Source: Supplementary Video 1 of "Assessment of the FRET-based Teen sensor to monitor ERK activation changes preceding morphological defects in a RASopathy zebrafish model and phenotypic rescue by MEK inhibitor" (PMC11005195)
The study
The authors use Teen zebrafish, which carry a FRET-based ERK activity sensor (CFP donor, YPet acceptor) under the ef1α promoter, and test whether FRET imaging can follow drug- and mutation-induced changes in RAS-MAPK signalling in early embryos.

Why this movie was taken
It is a baseline recording of one control Teen embryo, untreated as far as stated, made to check the live imaging method. The donor was excited at 458 nm, emission was collected in narrow wavelength bands, and donor and acceptor signals were separated by spectral unmixing. CFP shows where the sensor is; FRET (acceptor) signal relative to CFP is a proxy for ERK activity. The frames are shown in blue and yellow, probably CFP and FRET respectively, but the available text does not give the colour key. Single panel, 10x objective, one frame every 30 min, from about 9 to about 18 hours post-fertilisation (17 frames; no printed clock). Scale bar 200 µm.

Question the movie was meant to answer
How does the embryo develop under these imaging conditions, and where and when does the FRET signal differ relative to the donor?

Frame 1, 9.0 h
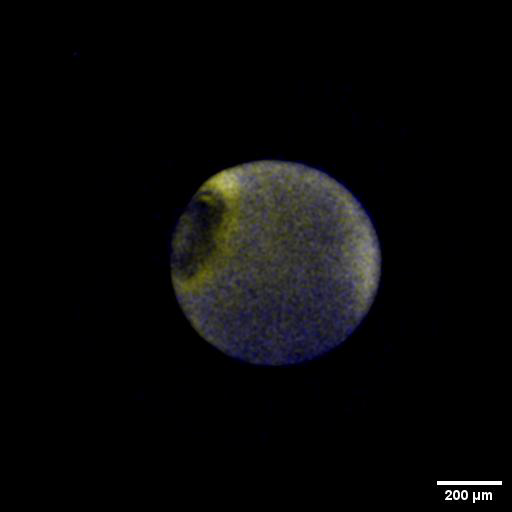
The zebrafish embryo is in late gastrulation: a sheet of blastoderm cells is spreading over one large yolk cell (epiboly), while cells at its leading margin move inward and converge toward the dorsal side to build the body axis. The dark oval, roughly 270 µm long, is most likely the yolk plug still uncovered at the vegetal pole, as expected near 90% epiboly, since yolk carries little sensor.

Known from other work, Fgf ligands made at the margin act through receptors, RAS, RAF and MEK to activate ERK, which helps specify and maintain mesoderm. In the Teen sensor, ERK phosphorylates a substrate peptide that then binds a neighbouring domain, bringing CFP and YPet together and raising FRET. The movie tests whether this readout can be followed in an undisturbed embryo.

Here the margin cells ringing the yolk plug show the highest apparent FRET relative to CFP, strongest at one end, which could be the dorsal side or simply thicker tissue. Blastoderm farther away is more mixed or donor-dominated, consistent with lower ERK activity. The flank opposite the plug is brighter in both signals, so it probably holds more cells or sensor rather than more active ERK. This assumes the likely colour assignment, and the overlay is not a calibrated ratio.

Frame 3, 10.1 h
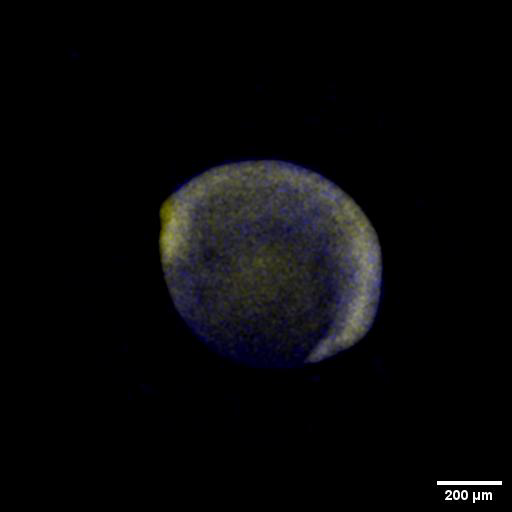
The embryo is finishing gastrulation: the margin closes over the yolk plug and its cells gather into a tailbud, while convergence and extension thicken the dorsal axis. By 9.6 h the uncovered yolk is no longer visible and a shallow notch lies between the converging lips, though slight turning of the embryo could help hide the plug. By 10.1 h this tissue has compacted into a small bulge, fitting bud stage.

At the opposite end, the bright flank has become a thick crescent with a sharp front, most likely the head rudiment. The axis joins it to the tailbud over the dorsal side, supporting the earlier guess that the brightest end of the margin was dorsal. The lateral and ventral flank dims, probably as cells move dorsally.

The tailbud keeps the highest apparent FRET relative to CFP, as reported in other Teen embryos, where the active margin becomes the tailbud (PMC6337290). Its purest rim lies on an advancing edge, where the displayed donor trails the moving tissue, so the rim is exaggerated; the excess also fills tissue behind it. The head is bright in both signals, so thicker tissue explains much of it.

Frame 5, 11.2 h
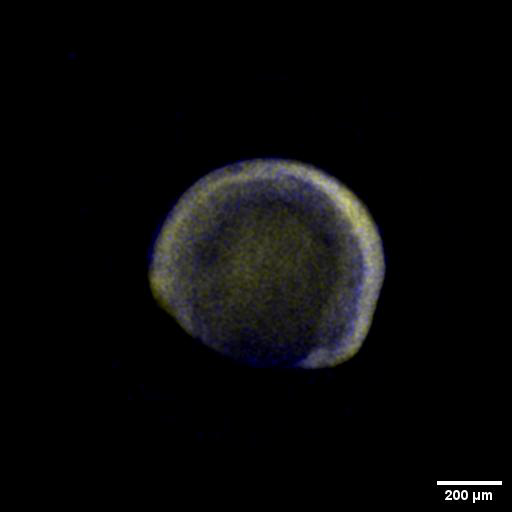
The embryo is now elongating its axis by convergence and extension, as expected for the first-somite stages. The tailbud advances roughly 200 µm around the yolk toward the ventral side while the front of the head barely moves, so this is lengthening rather than the whole embryo turning. The dorsal tissue condenses into a narrower, continuous band with a sharp edge against the yolk, probably as the neural plate thickens into a keel over the notochord and paraxial mesoderm. Individual somites are not resolved. The small mound at the anterior tip may be the polster, which forms the hatching gland.

The tailbud's apparent FRET excess weakens and narrows toward its tip, through lower ERK activity or cells shifting in depth; the thin rim itself is on the advancing edge and partly reflects the trailing donor image. Meanwhile a patch along the dorsal axis, well behind the head tip, gains FRET relative to CFP. It could be presumptive hindbrain, where ERK is active from late gastrulation in other Teen embryos, alongside fgf3 and fgf8a expression (PMC6337290), though thicker tissue may contribute. The diffuse signal over the yolk is probably autofluorescence, not ERK activity.

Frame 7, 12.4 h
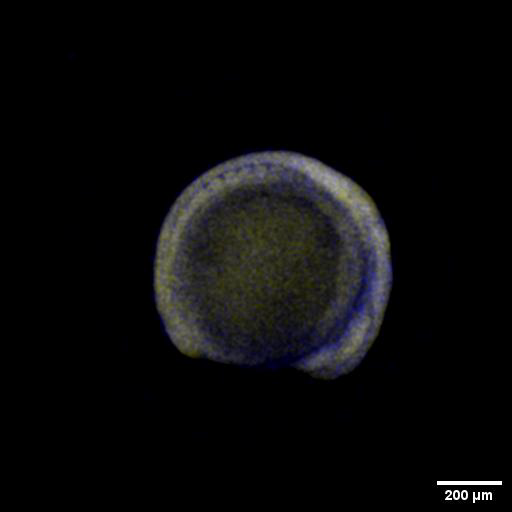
The embryo is extending its axis while the head takes shape and the trunk probably begins to segment. The tailbud travels a further 240 µm or so around the yolk, while the head front stays nearly in place, so growth is still mainly posterior. The trunk band splits into an outer layer, probably neural keel, and a deeper mesodermal layer, with a row of dark gaps between them. These gaps may mark somite boundaries, about six being expected by now, but this optical resolution cannot confirm it.

The head now bulges beyond the yolk and contains an elongated bright mass, possibly an optic vesicle, which is known to form at about this age.

The presumed hindbrain patch loses most of its FRET excess, leaving a small remnant. The tailbud's strongest excess is a thin spot at its advancing tip, where the trailing donor exaggerates it, but a weaker excess extends through the tailbud and the neighbouring posterior axis. That fits ERK activity in tailbud and presomitic mesoderm, known in Teen embryos at the 6-somite stage (PMC6337290). The donor-dominated strip between head and yolk sharpens, but there the signal is too weak to establish low ERK activity.

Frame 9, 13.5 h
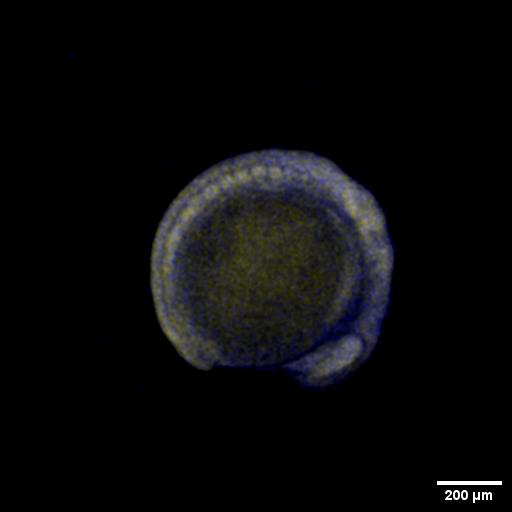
The embryo is now visibly segmenting its trunk mesoderm. The deeper layer has become a row of bright blocks about 45-50 µm apart, in the size range of somites, which strengthens the earlier reading of the dark gaps as somite boundaries. Toward the tail this layer continues as a smoother band, probably unsegmented presomitic mesoderm. In zebrafish, somites form about every 30 min as cells leave the tailbud's Fgf/ERK influence.

The tailbud rounds into a blunt knob but advances only about 60 µm, far less than in the previous interval. The elongated head mass becomes a smooth-edged oval, set off from the brain behind it, so an optic vesicle is now more convincing. A shallow notch in the brain outline may mark the midbrain-hindbrain constriction.

The tailbud loses the thin FRET-rich rim at its tip as its advance slows, which fits a rim produced partly by movement. The tailbud as a whole still has more FRET relative to CFP than the brain, and slightly more than the somites, compatible with continuing Fgf/ERK activity. The somite row looks slightly richer in FRET than the overlying neural layer. The presumed hindbrain patch is bright in both signals and close to balance. These differences are modest and could partly reflect tissue depth.

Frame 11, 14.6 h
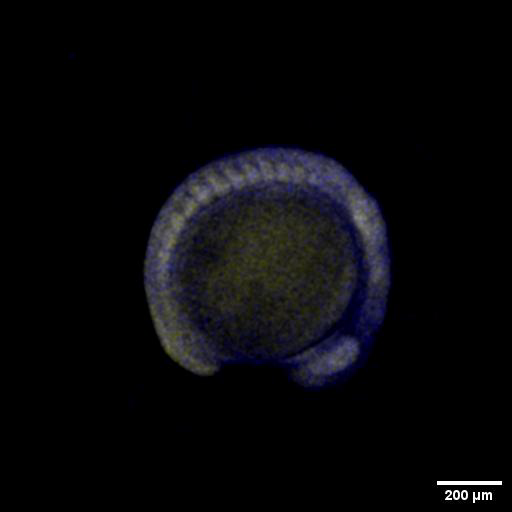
The embryo is enlarging and adding somites rather than rapidly lengthening its axis. Its somites, small rounded blocks at 13.5 h, now form about ten taller, partly slanted blocks that reach further toward the back, with boundaries crossing much of the trunk's depth. The segmented row also extends tailward, fitting known anterior-to-posterior somite formation. Epithelialisation and cell elongation probably contribute to this reshaping, though a slight roll could expose more of each somite's side. The tailbud advances only about 20 µm, but its tip projects more clearly from the yolk, perhaps preparing to lift free.

The optic vesicle stays distinct, while the brain behind it dims and its notch flattens, leaving the midbrain-hindbrain boundary uncertain.

The anterior somites and the brain around the presumed hindbrain patch lose FRET relative to CFP, while the patch's bright core changes little. The tailbud holds its ratio, so it now stands out more from the trunk. Its tip has barely moved, so displacement is unlikely to explain this. Persisting ERK activity in the tailbud with a decline in maturing tissue is plausible, although changing depth and acceptor bleaching could also lower the trunk signal.

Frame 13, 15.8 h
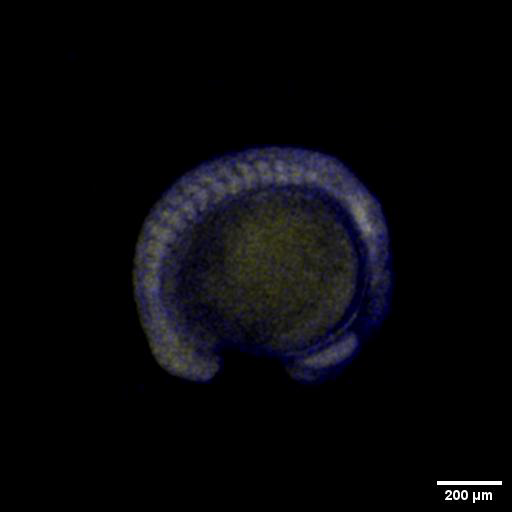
The embryo keeps adding somites while its tail begins to lift off the yolk. The segmented row now extends well toward the tail, with roughly a dozen blocks resolved, close to the 13-14 expected at this age. The posterior trunk swings outward by about 35 µm and the tailbud thickens, as a clear notch opens beneath it. Continued supply of progenitors and axis extension probably drive this tail outgrowth, aided by yolk reshaping.

The presumed optic vesicle narrows from an oval to a flatter strip along the yolk, fitting its known flattening and turning before eye-cup formation, although a slight head tilt could contribute.

The presumed hindbrain patch stands out more because the brain around it dims; its own FRET relative to CFP stays near balance and does not rise. It could include the otic placode, whose induction needs Fgf3 and Fgf8 (PMC1794237), but brighter or shallower tissue is an alternative. The somites fall slightly further toward the donor. The tailbud's ratio also slips, yet it remains the most FRET-rich part of the axis, so the spatial order persists even as the signal declines overall.

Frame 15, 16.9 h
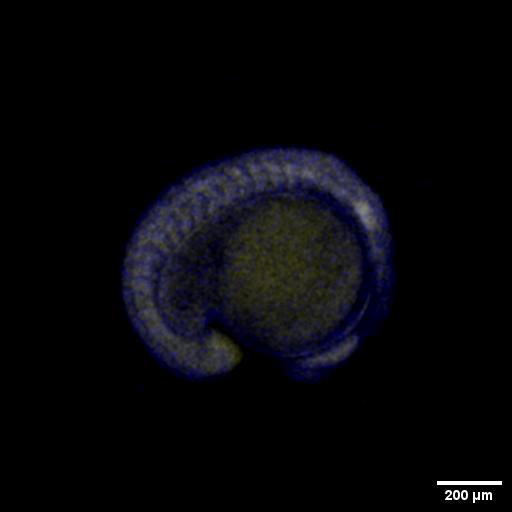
The embryo is freeing its tail from the yolk. The tail tip advances about 80 µm, mostly in the second half of the interval, while the notch beneath it deepens and the posterior trunk bows outward by about 30 µm. Tailbud progenitors and axis extension probably drive this growth. The yolk behind the main ball narrows, perhaps the start of the yolk extension.

The somites deepen, and their slanted boundaries now cross much of the trunk. Segmentation has probably continued (about 15-16 pairs are expected), but posterior boundaries are too blurred to count. The optic vesicle thins further, consistent with continued flattening.

The tailbud gains a FRET-rich edge, first thin and then broader across its tip, but this edge is the advancing front, where the displayed donor trails the tissue. It is therefore not evidence that ERK switches back on. Behind that edge the tailbud's ratio does not rise overall; it stays above the trunk's, which keeps falling, compatible with sustained rather than renewed Fgf/ERK activity. The presumed hindbrain patch shrinks to a compact spot, bright in both signals, which makes an otic placode more plausible but does not prove it.

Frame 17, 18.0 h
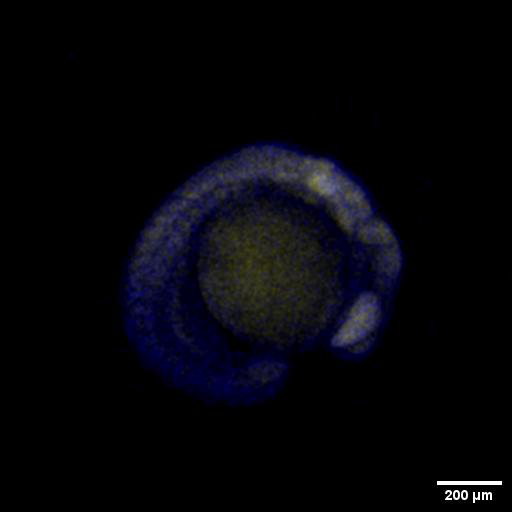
The embryo is shaping its brain and eye while its body turns. Over the whole interval the tail tip, hindbrain patch and eye swing around the yolk the same way, by roughly 25-30 degrees, so most of the tail's roughly 150 µm advance is rotation. The tail-eye gap shortens by only about 25 µm, in the first half, leaving room for a little growth. Spontaneous muscle contractions are known to begin near 17-19 h and may contribute, though drift is possible.

The brain now shows a sharp constriction, probably the midbrain-hindbrain boundary, as the turn brings it into view. The eye rudiment is a broader wedge, consistent with early optic cup formation; some of its earlier thinning was therefore probably tilt.

At 17.4 h the tail tip looks almost purely FRET, but the displayed donor lags behind the moving tip while the FRET signal itself weakens, so this is not an ERK peak. It then fades as the posterior body dims and its somites, already indistinct at 17.4 h, move out of focus, which does not establish ERK shutdown. The hindbrain/otic patch broadens and, with the eye, is richest in FRET relative to the trunk. Both fit known Fgf/ERK sites; ERK is active in the anterior retina of Teen embryos at this age (PMC6337290). Both are also bright tissue newly turned into view, so depth limits the comparison.

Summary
The embryo turns a spherical cell sheet into a segmented body by moving tissue over the yolk, converging it dorsally and extending it from the tailbud. Fgf ligands are known to activate ERK through RAS, RAF and MEK, and Teen reports that activity as FRET.

At 9.0 h the blastoderm margin still ringed the probable yolk plug. By 10.1 h the margin had closed into a tailbud, and by 12.4 h the axis had lengthened around the yolk while the head front stayed nearly still. Somite-sized blocks were clear at 13.5 h. About a dozen were resolved at 15.8 h, when the tail began lifting off the yolk. The presumed optic vesicle appeared from 12.4-13.5 h and became a wedge-shaped eye rudiment by 18.0 h, alongside a probable midbrain-hindbrain constriction. From 16.9 h the tail's advance was mostly body rotation.

Apparent FRET excess moved from the margin to the tailbud, which stayed above the trunk until it left focus. A presumed hindbrain patch had a clear excess near 11 h, then stayed close to balance while the trunk fell from about equal FRET and donor at 13.5 h to about two-thirds by 18.0 h.

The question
The movie answers the developmental part fairly clearly: this embryo gastrulates, segments, and forms head and tail on roughly the expected schedule. Seventeen frames at 30 min span 8 h rather than 9, so later ages may be off by up to an hour. One embryo without an unimaged sibling cannot exclude subtle phototoxicity.

It answers the ERK part only partly. Assuming the likely colour key, FRET is highest relative to donor at the margin (9.0 h), in the tailbud (10.1-16.9 h) and in the presumed hindbrain (11.2 h); at 18.0 h the hindbrain/otic patch and eye stand above the trunk. These sites broadly match earlier Teen and phospho-ERK maps (PMC6337290). However, the displayed donor carries part of the previous time point, which makes advancing edges look FRET-rich, and bright tissue tends to score higher than dim tissue. Without calibrated ratios, MEK inhibition or phospho-ERK staining, ERK levels and their timing are not established.

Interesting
1. The presumed hindbrain patch has an excess near 11 h, loses most of it by 12.4 h, then keeps a near-balanced core while surrounding tissue declines; it broadens at 18.0 h as the body turns. It may reflect successive Fgf responses in hindbrain and otic tissue. Confidence is moderate in the early excess, low in its identity and dynamics. Test with ratiometric confocal stacks, a pax2a reporter, and MEK or Fgf-receptor inhibition.

2. The tailbud stays more FRET-rich than the trunk from 13.5 to 16.9 h, even when barely moving and dimmer than the somites. Progenitors may sustain ERK signalling while maturing trunk loses it. Confidence is moderate in the spatial difference, low in the cause of the trunk's decline, since bleaching and depth could contribute. The FRET-rich tip at 16.9-17.4 h is largely donor lag, not a renewed burst. Test with light-sheet ratio imaging, a phosphorylation-dead sensor and timed phospho-ERK staining.

3. Tailbud advance slows from about 240 µm (11.2-12.4 h) to 60 and then 20 µm per interval, while somites become taller. Extension may be giving way to tissue thickening and somite reshaping before the tail grows free. Confidence is moderate in the slowing, low in the cause, since slight rolling could contribute. Test by tracking nuclei in 3D and measuring axis length and tissue volume in several embryos.

